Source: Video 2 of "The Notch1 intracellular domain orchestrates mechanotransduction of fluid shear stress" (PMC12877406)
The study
The authors ask how the shear stress of laminar flow activates the receptor Notch1 in cultured primary human dermal blood microvascular endothelial cells (hdBECs), using imaging, gene knockouts, truncated receptors and biochemistry.

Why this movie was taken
To follow endogenous Notch1 in living cells. A confluent hdBEC monolayer in a parallel plate flow chamber was flow-conditioned overnight (20 dyn/cm2 in the methods), then incubated for 30 min with an Alexa Fluor 647-conjugated antibody against the Notch1 extracellular domain, and imaged by spinning disk confocal. No knockout or drug is mentioned. The only signal is the antibody, apparently shown in inverted grey (dark = more label); cell borders are not marked. The arrow gives flow direction, left to right. The file appears to show a wide field (scale bar 25 µm), then an enlarged inset (scale bar 5 µm). Clock is minute:second, 00:00 to 05:30; the frame count suggests about 10 s per frame, with the clock run twice, but this is not stated. Playback 5 fps.

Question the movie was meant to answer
Where is labelled Notch1 in cells under flow, and does it move over time, and if so how?

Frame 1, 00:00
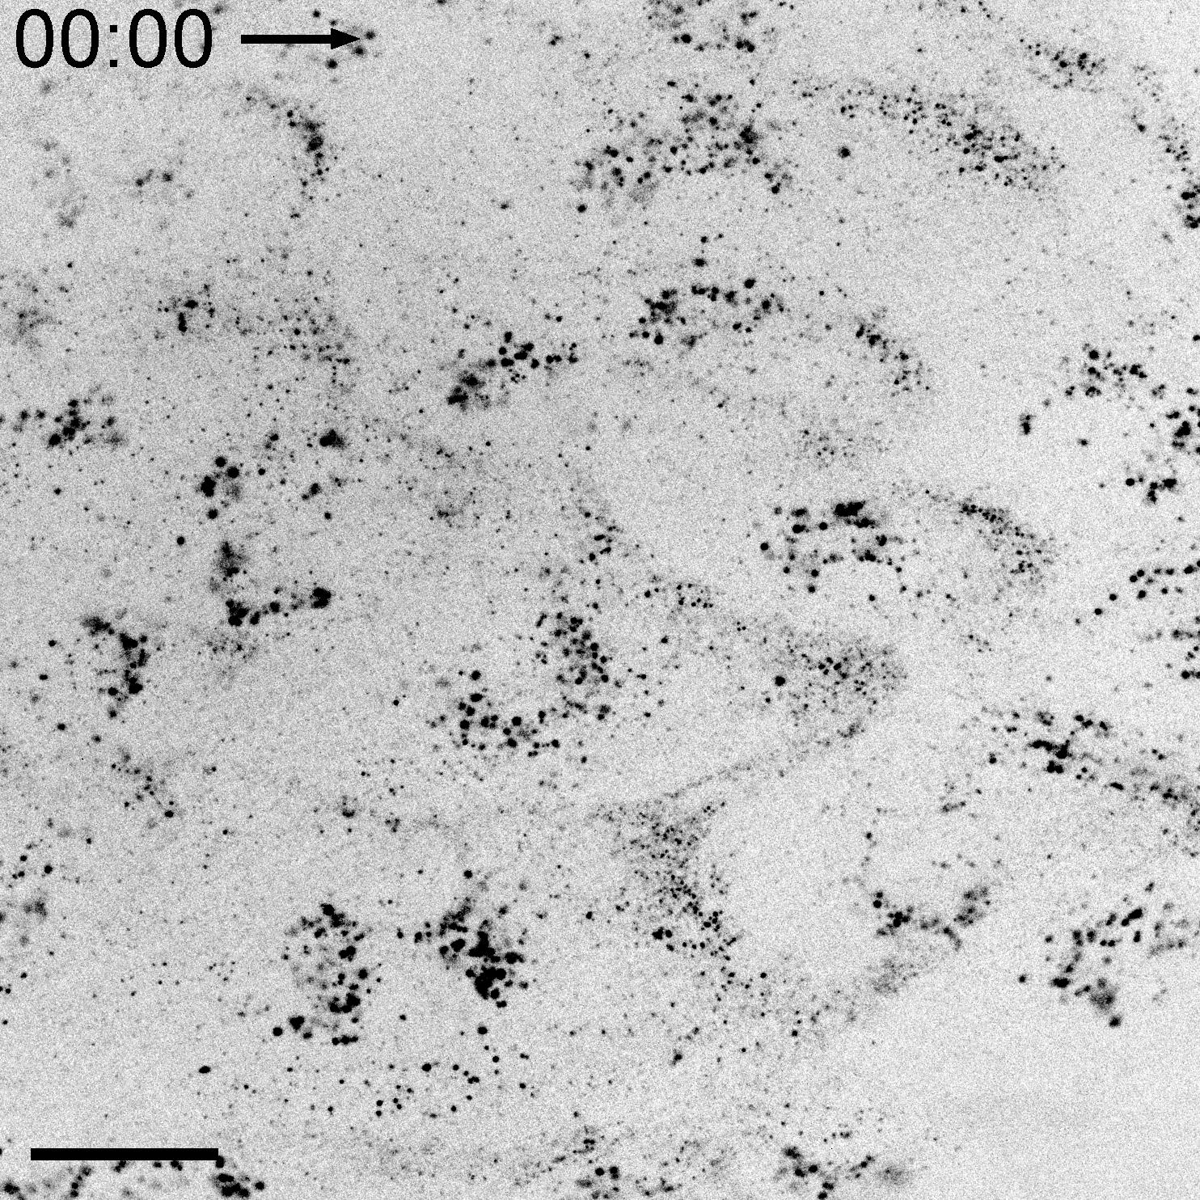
Notch1 is a single-pass receptor at the endothelial surface. Normally, a ligand on a neighbouring cell pulls on its extracellular domain, exposing a site for ADAM cleavage; γ-secretase then frees the intracellular domain, which goes to the nucleus and changes transcription. Laminar flow also activates Notch1 in endothelium, and this experiment asks where the receptor sits under flow and whether it moves. The antibody reports the extracellular domain, so it cannot show cleavage or signalling by itself.

After overnight flow and 30 min of labelling, these cells hold Notch1 in two visible populations. Coarse, intense puncta gather in arcs and clusters beside label-free areas that are probably nuclei; they are likely endosomes or lysosomes carrying internalised receptor and antibody, and a bivalent antibody may itself promote that uptake. Much finer puncta are scattered thinly across the cells but crowd into crescents and wedges, several with a rounded front facing downstream and one continuing into a thin line that probably follows a cell edge. These are probably surface receptor clusters enriched at downstream ends, although without a border marker an upstream edge of the next cell, or overlapping membranes, remains possible. One frame cannot show whether receptors travelled there, were delivered there, or are retained there.

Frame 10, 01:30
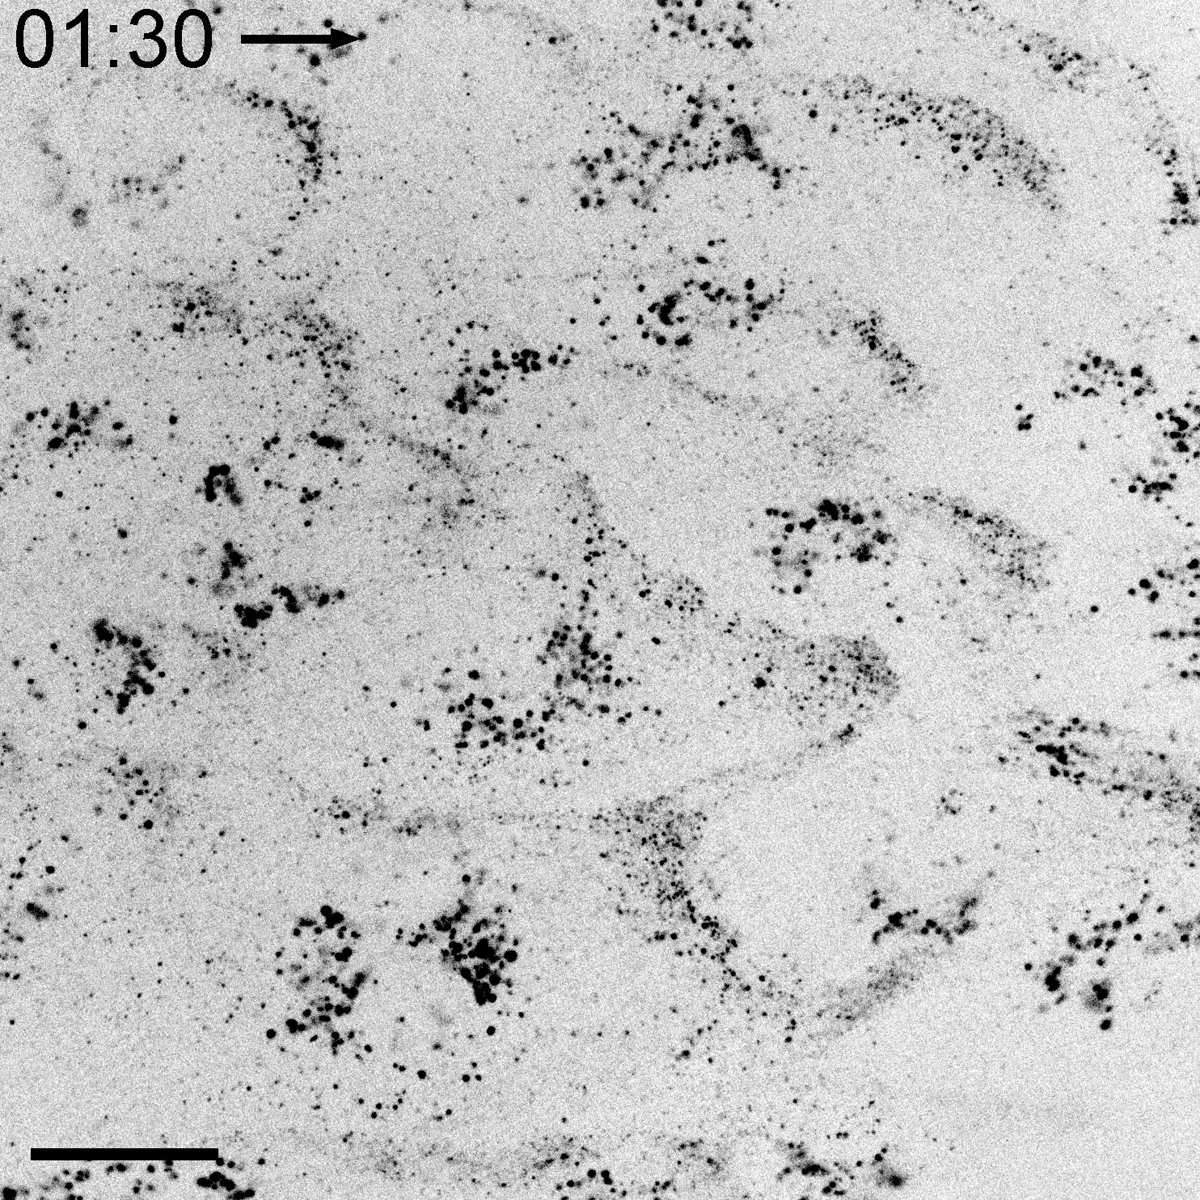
The cells keep their Notch1 layout for 90 s while the labelled structures within it rearrange. Coarse puncta shift by up to a few micrometres but mostly stay in their clusters: near the left side, one loose group draws into a tight clump, and a neighbouring row beside it reshuffles. This local shuffling fits endosomes or lysosomes moving on cytoskeletal tracks near the nucleus. One punctum behind the central wedge behaves differently: it travels about 6 µm against the flow, toward its cell's coarse cluster.

The fine-puncta crescents and wedges change little, slipping upstream by about 1 µm or less on the downstream side of the field. In the central wedge the fine puncta are too crowded to follow singly, but their pattern as a whole moves about 1.3 µm upstream, against about 0.7 µm for the dense patch on the wedge's lower flank. Fine label is therefore not simply tethered there; some is carried inward relative to the cell end, perhaps with cortical actin, and would need replacing for the wedge to persist. Nothing here shows transport toward the downstream ends.

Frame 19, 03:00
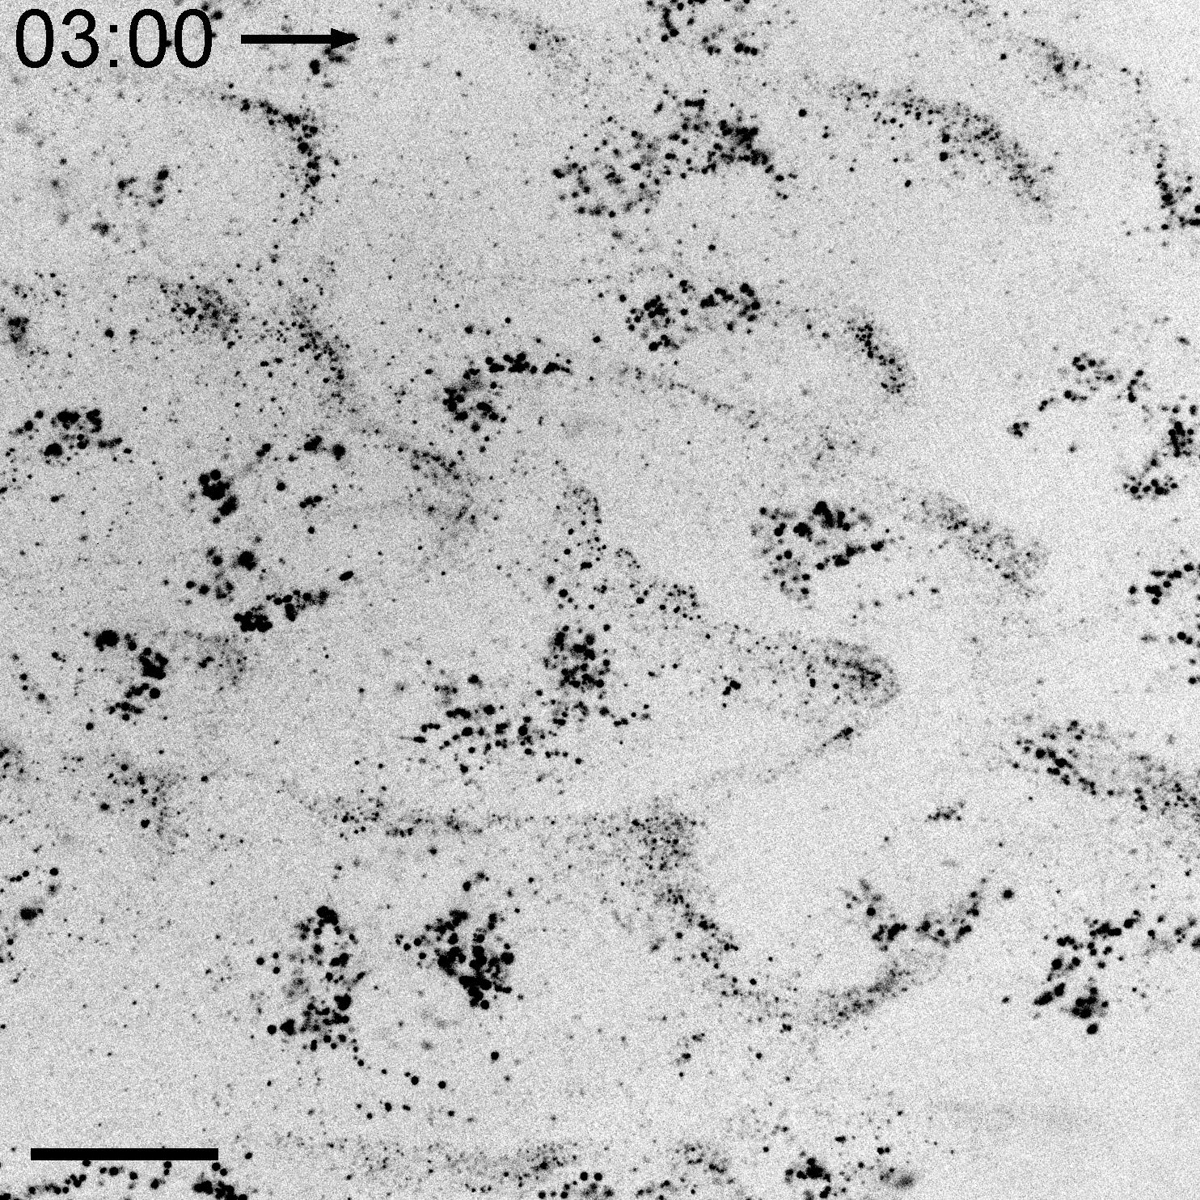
The cells still hold Notch1 in the same two populations, and some downstream crescents keep slipping. In several cells beside the upper and downstream-side clusters, the crescent and the coarse puncta upstream of it shift by roughly 0.7-2 µm against the flow, while the large central wedge keeps its front in place. This difference between cells argues against simple stage drift, although the whole field also jerks sideways by about 0.5-0.8 µm at 01:50 and 02:00, which is stage motion. The uneven part probably reflects small upstream movement or retraction of individual cells.

Within the central wedge, the fairly even fine label becomes a denser streak behind a faint rounded rim, so the receptor pool can rearrange without its boundary advancing; membrane folding or a focus change could also contribute. Coarse puncta keep reshuffling. The punctum already moving inward behind the wedge covers about 10 µm more, with one step of nearly 4 µm in 10 s, and by 03:00 joins a small group beside the cell's perinuclear cluster. At least one Notch1 carrier, probably an endosome on microtubules, thus crosses much of the cell against the flow. Neither population shows net downstream transport.

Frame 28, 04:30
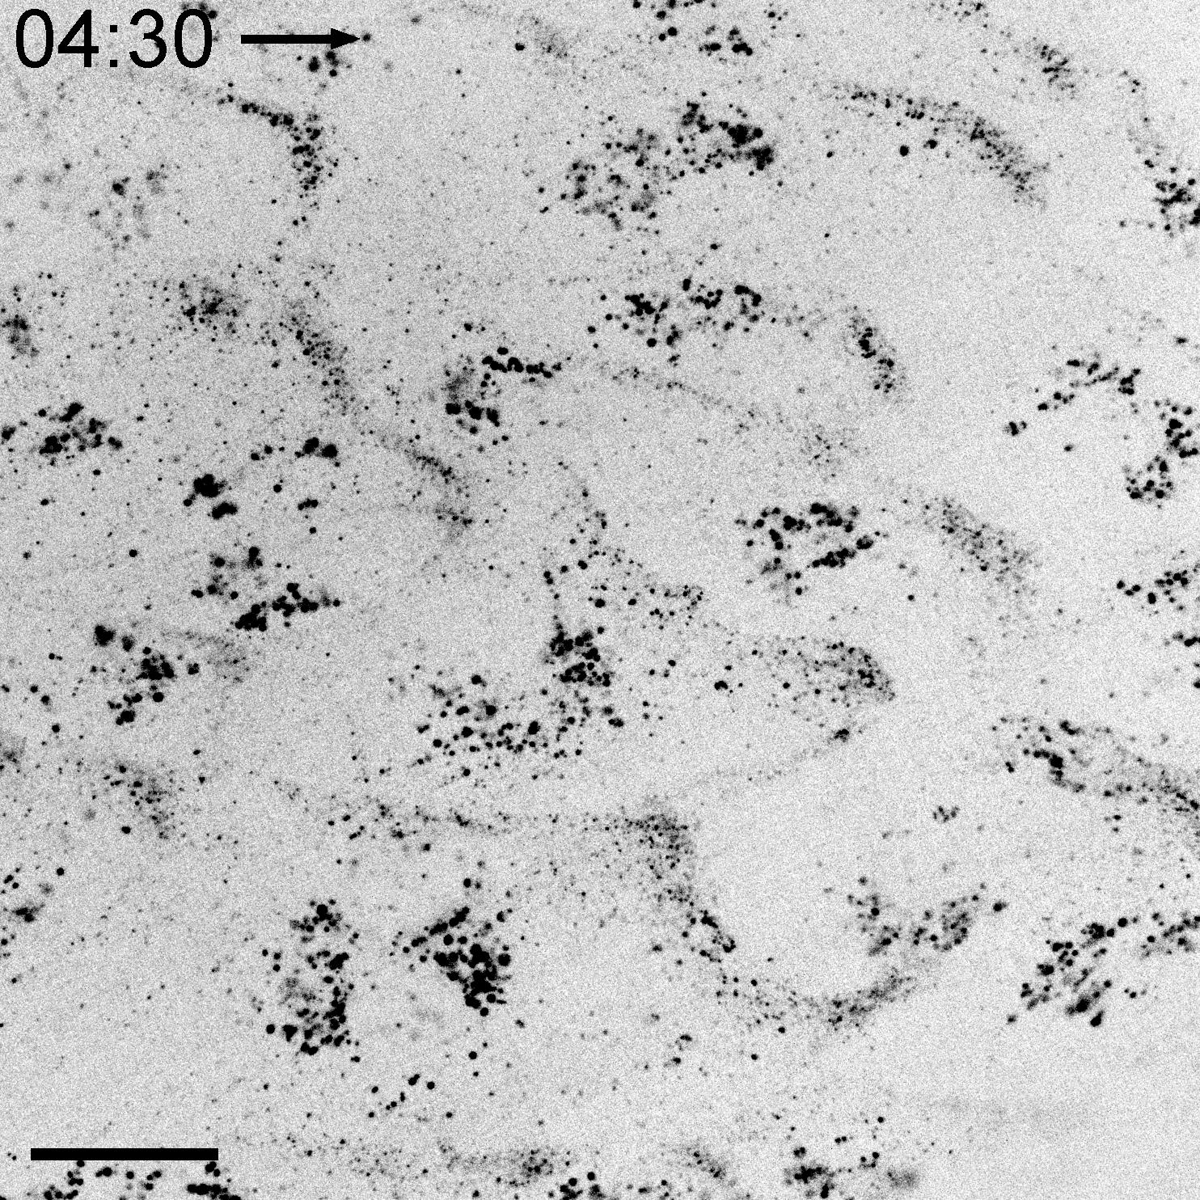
The cells keep Notch1 in the same downstream crescents while some cells continue to edge against the flow. On the downstream side of the field, several coarse clusters shift upstream by about 1 µm, and at least one crescent moves with its cluster; groups farther upstream shift less. This extends the slow drift seen earlier and could be active migration, since dermal microvascular endothelial monolayers migrate against the flow under shear gradients in other work (PMC13731646). If so, these fine-puncta pools would mark trailing ends. Without borders, that remains a guess.

In the central wedge, the dense streak disperses and fine label again fills the area up to the rounded front, so the streak was temporary, from local receptor or membrane rearrangement or a focus change. Coarse puncta shuffle within their clusters, as expected of endosomes, and no stream of them moves toward the crescents. The wedge's fine puncta cannot be followed singly, but their pattern moves about 1.5 µm upstream while the lower flank patch moves about 0.7 µm. The fine pool therefore drifts inward relative to the cell end, as label coupled to retrograde actin flow would.

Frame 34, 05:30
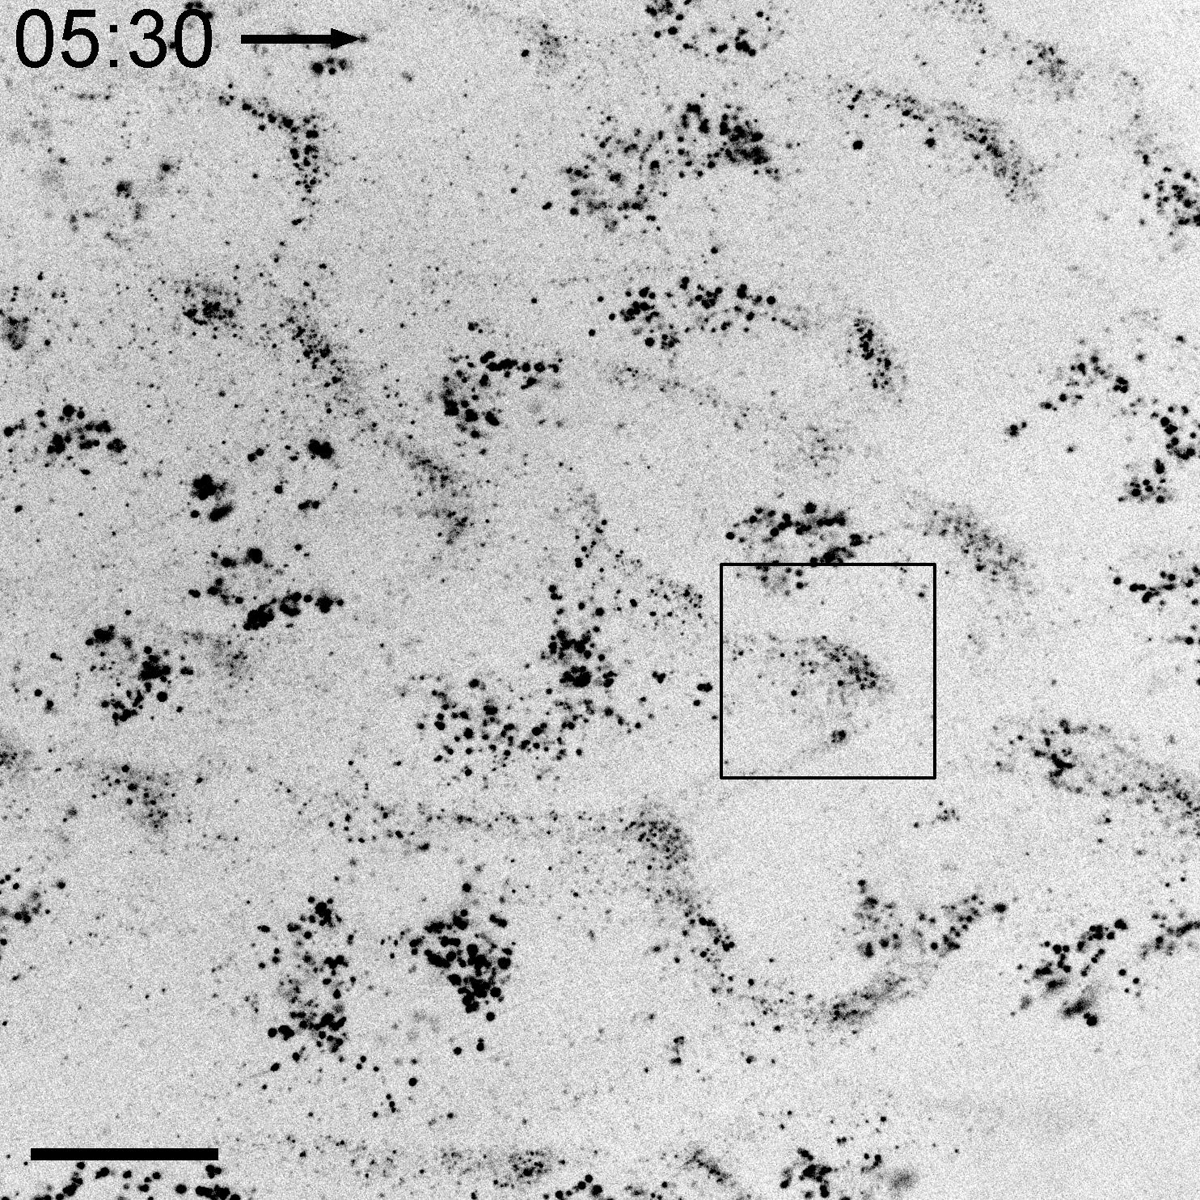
The cells end this pass with Notch1 still concentrated at the same downstream crescents, so this polarised layout persists for 5.5 min despite movement within it. In the boxed tip, fine label gathers along one flank and the tapered front, while a faint line of puncta follows the other flank upstream. Together they outline what looks like one cell's downstream end, favouring that reading over a neighbour's upstream edge. Over the whole pass, the fine pattern in this tip moves about 1 µm/min against the flow, and that in the topmost crescent about 0.5 µm/min while its cell's coarse cluster hardly shifts; the wedge below the box shows no such drift. A persistent tip over drifting label suggests exchange in balance rather than simple retention.

Behind the tip, a bright body travels about 12 µm upstream during this last minute and slows beside a coarse pair, which itself moves about 2 µm. The coarse cluster in the cell above shifts only about 0.4 µm, so cell movement explains little. These are probably endosomes carrying Notch1 inward along the cytoskeleton. The box probably marks the area to be enlarged.

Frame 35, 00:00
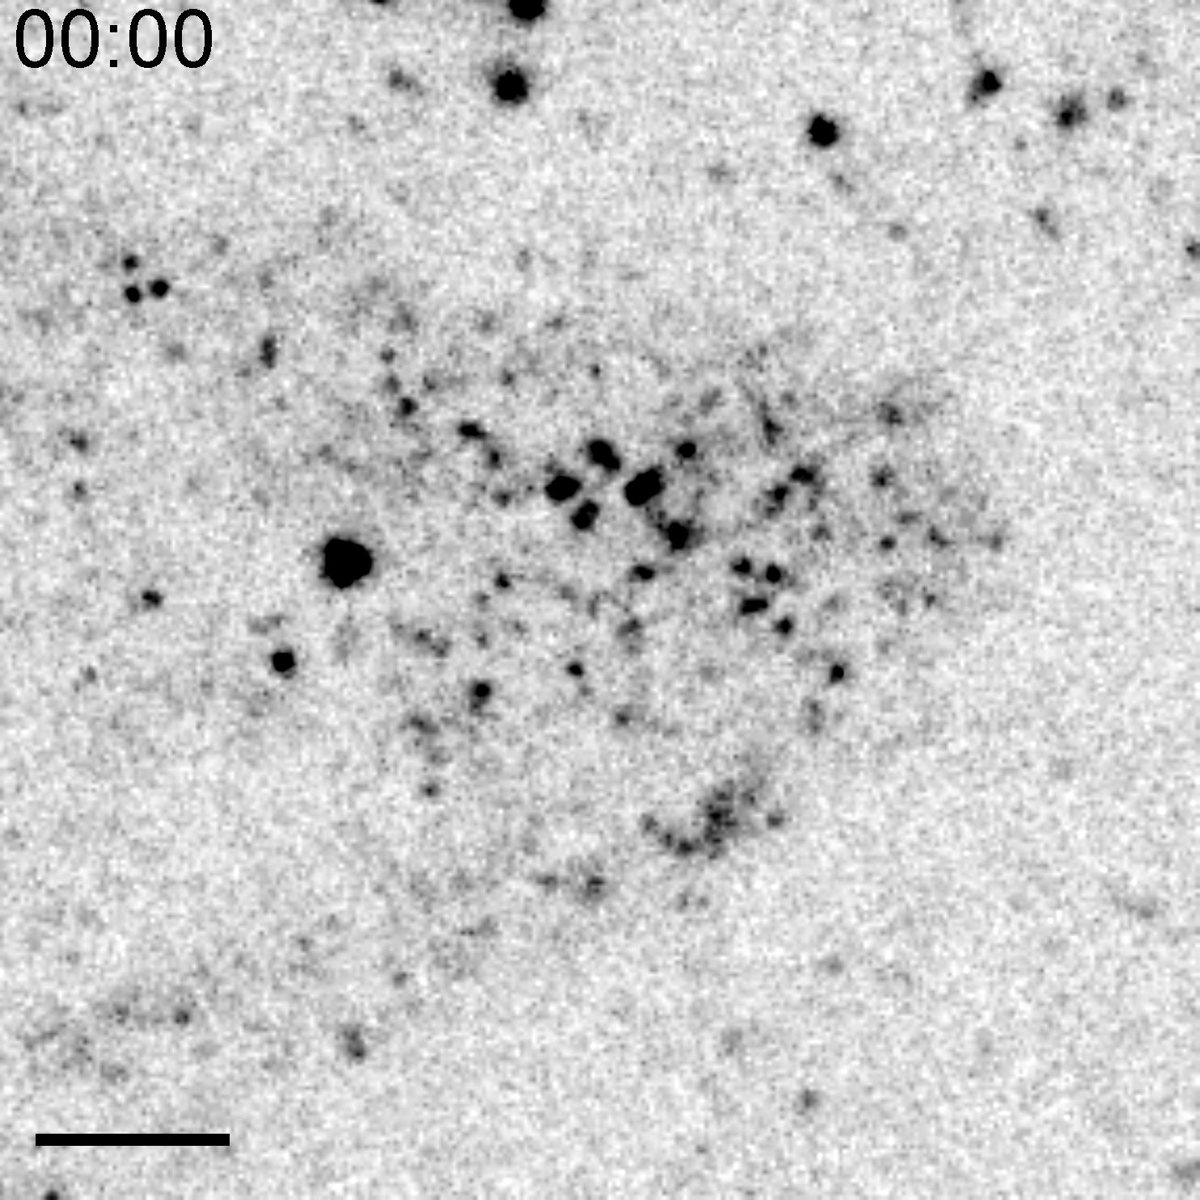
The clock restarts here on the boxed tip and replays the same minutes enlarged, so differences from the last frame are not a response of the cell. At this scale, the cell's downstream end holds Notch1 as separate puncta of very different brightness over a faint granular haze, rather than as a uniform sheet. Many spots are near the resolution limit, so their true size and receptor number are unknown; the haze could be dimmer, dispersed receptor or out-of-focus label.

This refines my earlier split into coarse and fine populations: several bright puncta lie inside the tip itself, and could be larger surface clusters or endosomes just beneath the membrane. Label falls away beyond the blunt downstream front, while a denser patch and a broken line continue upstream along one flank, supporting a cell end. The spots are now distinct enough to follow, but one frame cannot show whether they move directionally.

